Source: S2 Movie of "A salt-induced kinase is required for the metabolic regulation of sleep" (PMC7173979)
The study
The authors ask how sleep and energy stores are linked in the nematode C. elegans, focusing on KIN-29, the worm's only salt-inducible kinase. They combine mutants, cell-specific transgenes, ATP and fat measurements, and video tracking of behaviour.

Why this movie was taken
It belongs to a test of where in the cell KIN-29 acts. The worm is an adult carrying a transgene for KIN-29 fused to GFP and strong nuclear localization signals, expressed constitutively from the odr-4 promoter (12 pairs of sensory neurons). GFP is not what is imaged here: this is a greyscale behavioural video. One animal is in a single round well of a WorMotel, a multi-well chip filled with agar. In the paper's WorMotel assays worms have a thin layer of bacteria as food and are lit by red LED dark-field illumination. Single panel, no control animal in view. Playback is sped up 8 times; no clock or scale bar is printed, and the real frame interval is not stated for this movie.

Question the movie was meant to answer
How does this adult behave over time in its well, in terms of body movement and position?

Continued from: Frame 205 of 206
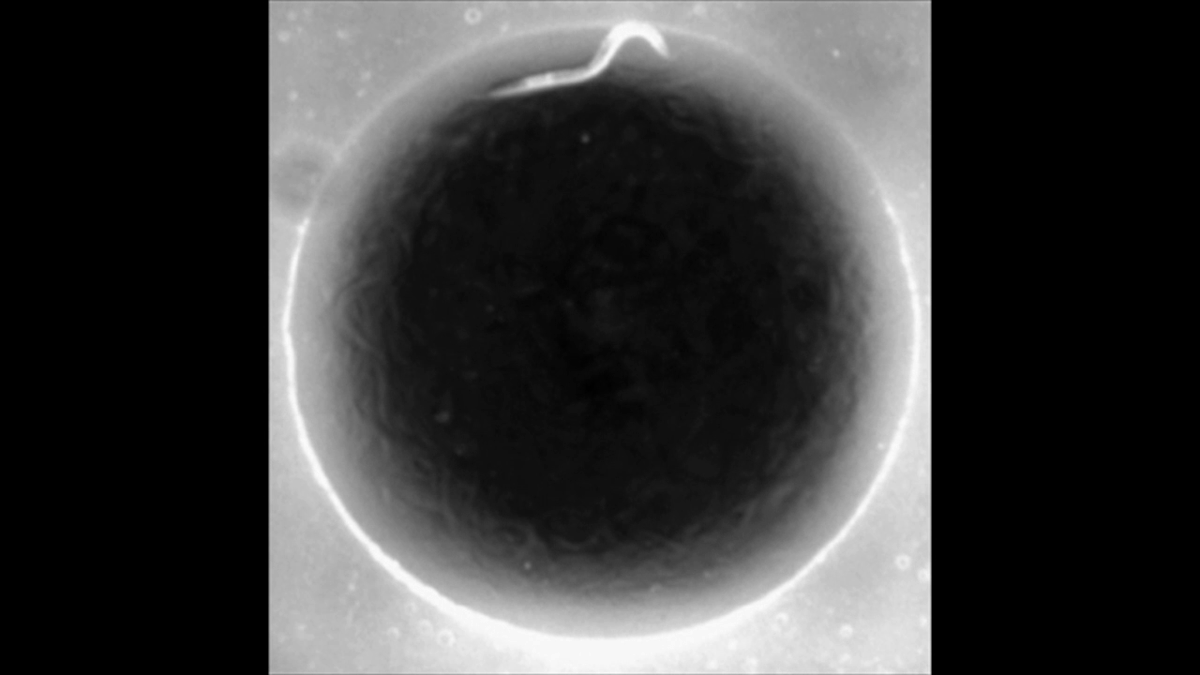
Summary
Motor neurons drive dorsal and ventral body-wall muscles in alternation, sending bends along the body that push against the agar. Sleep-promoting neurons can suppress this drive. In this adult the drive switched between rest and weak output without producing a sustained crawl. The head is probably the dim end away from the rim. The animal was still from frame 1 until just before frame 35, then backed up by about 8 to 9% of its length toward the rim. To frame 88 it shuttled forward and backward in slides of about 2 to 5%, passing through a nearly fixed middle bend, while its head curled and swung. The body stopped first (after frame 88), the head kept swinging until about frame 110, and by 114 both were still. A leftover bend in the trunk flattened slowly until just before 181. The worm then backed up by about 16% in steps, to frame 205. The camera gives about eight new images per 30 frames. At the stated eightfold speed, that means one image per second and about 55 seconds of real time if the file plays at 30 frames per second.

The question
The movie answers the descriptive question clearly. This adult stays at one piece of the well margin, never crossing the well. It alternates long stillness of head and body (frames 1 to about 34, and about 114 to 180) with small shifts or head movement (frames 35 to about 113 and 181 to 205). It is alive and able to move, with no visible stimulus behind either restart. The study's awake wild-type adult, filmed the same way, crosses much of its well, and while it stays in one place its head moves in nearly every camera image.

It answers only partly whether the animal sleeps. Stillness that includes the head, a relaxed posture and reversibility fit sleep promoted by nuclear KIN-29. But at 30 frames per second the still bouts last only about 8 and 18 seconds within the clip, just short of the 20 seconds used to score adult sleep elsewhere [PMC7939084], and feeding and responsiveness are not visible. With one animal of each kind, the movies cannot show that the transgene causes this behaviour.

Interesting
1. The body repeatedly slips both ways through one bend (frames 35 to 88). Drive may alternate between forward and backward command interneurons without either being sustained. I am sure of the slides but not their cause. Calcium imaging of AVA and AVB would test it.

2. Movement is lost in order: the trunk stops sliding, then the head stops swinging, then the trunk's leftover bend flattens to about a quarter of its depth (frames 88 to 178), almost to the straightness of the opening bout. This could be muscle relaxing as the animal falls asleep, or passive recoil on the agar. The flattening is measured, but it is one episode. Imaging RIS, ALA and muscle calcium across many bouts would help.

3. Both long still bouts end in a slide of about 8 to 9% of body length toward the rim (frames 35 and 181), probably reversals. Arousal may first release backward drive, or the wall ahead may favour backing away. Two events could be chance, and the slow camera hides their speed. Faster video of many bouts, with clear head identity, controls and mild stimuli, would test this.

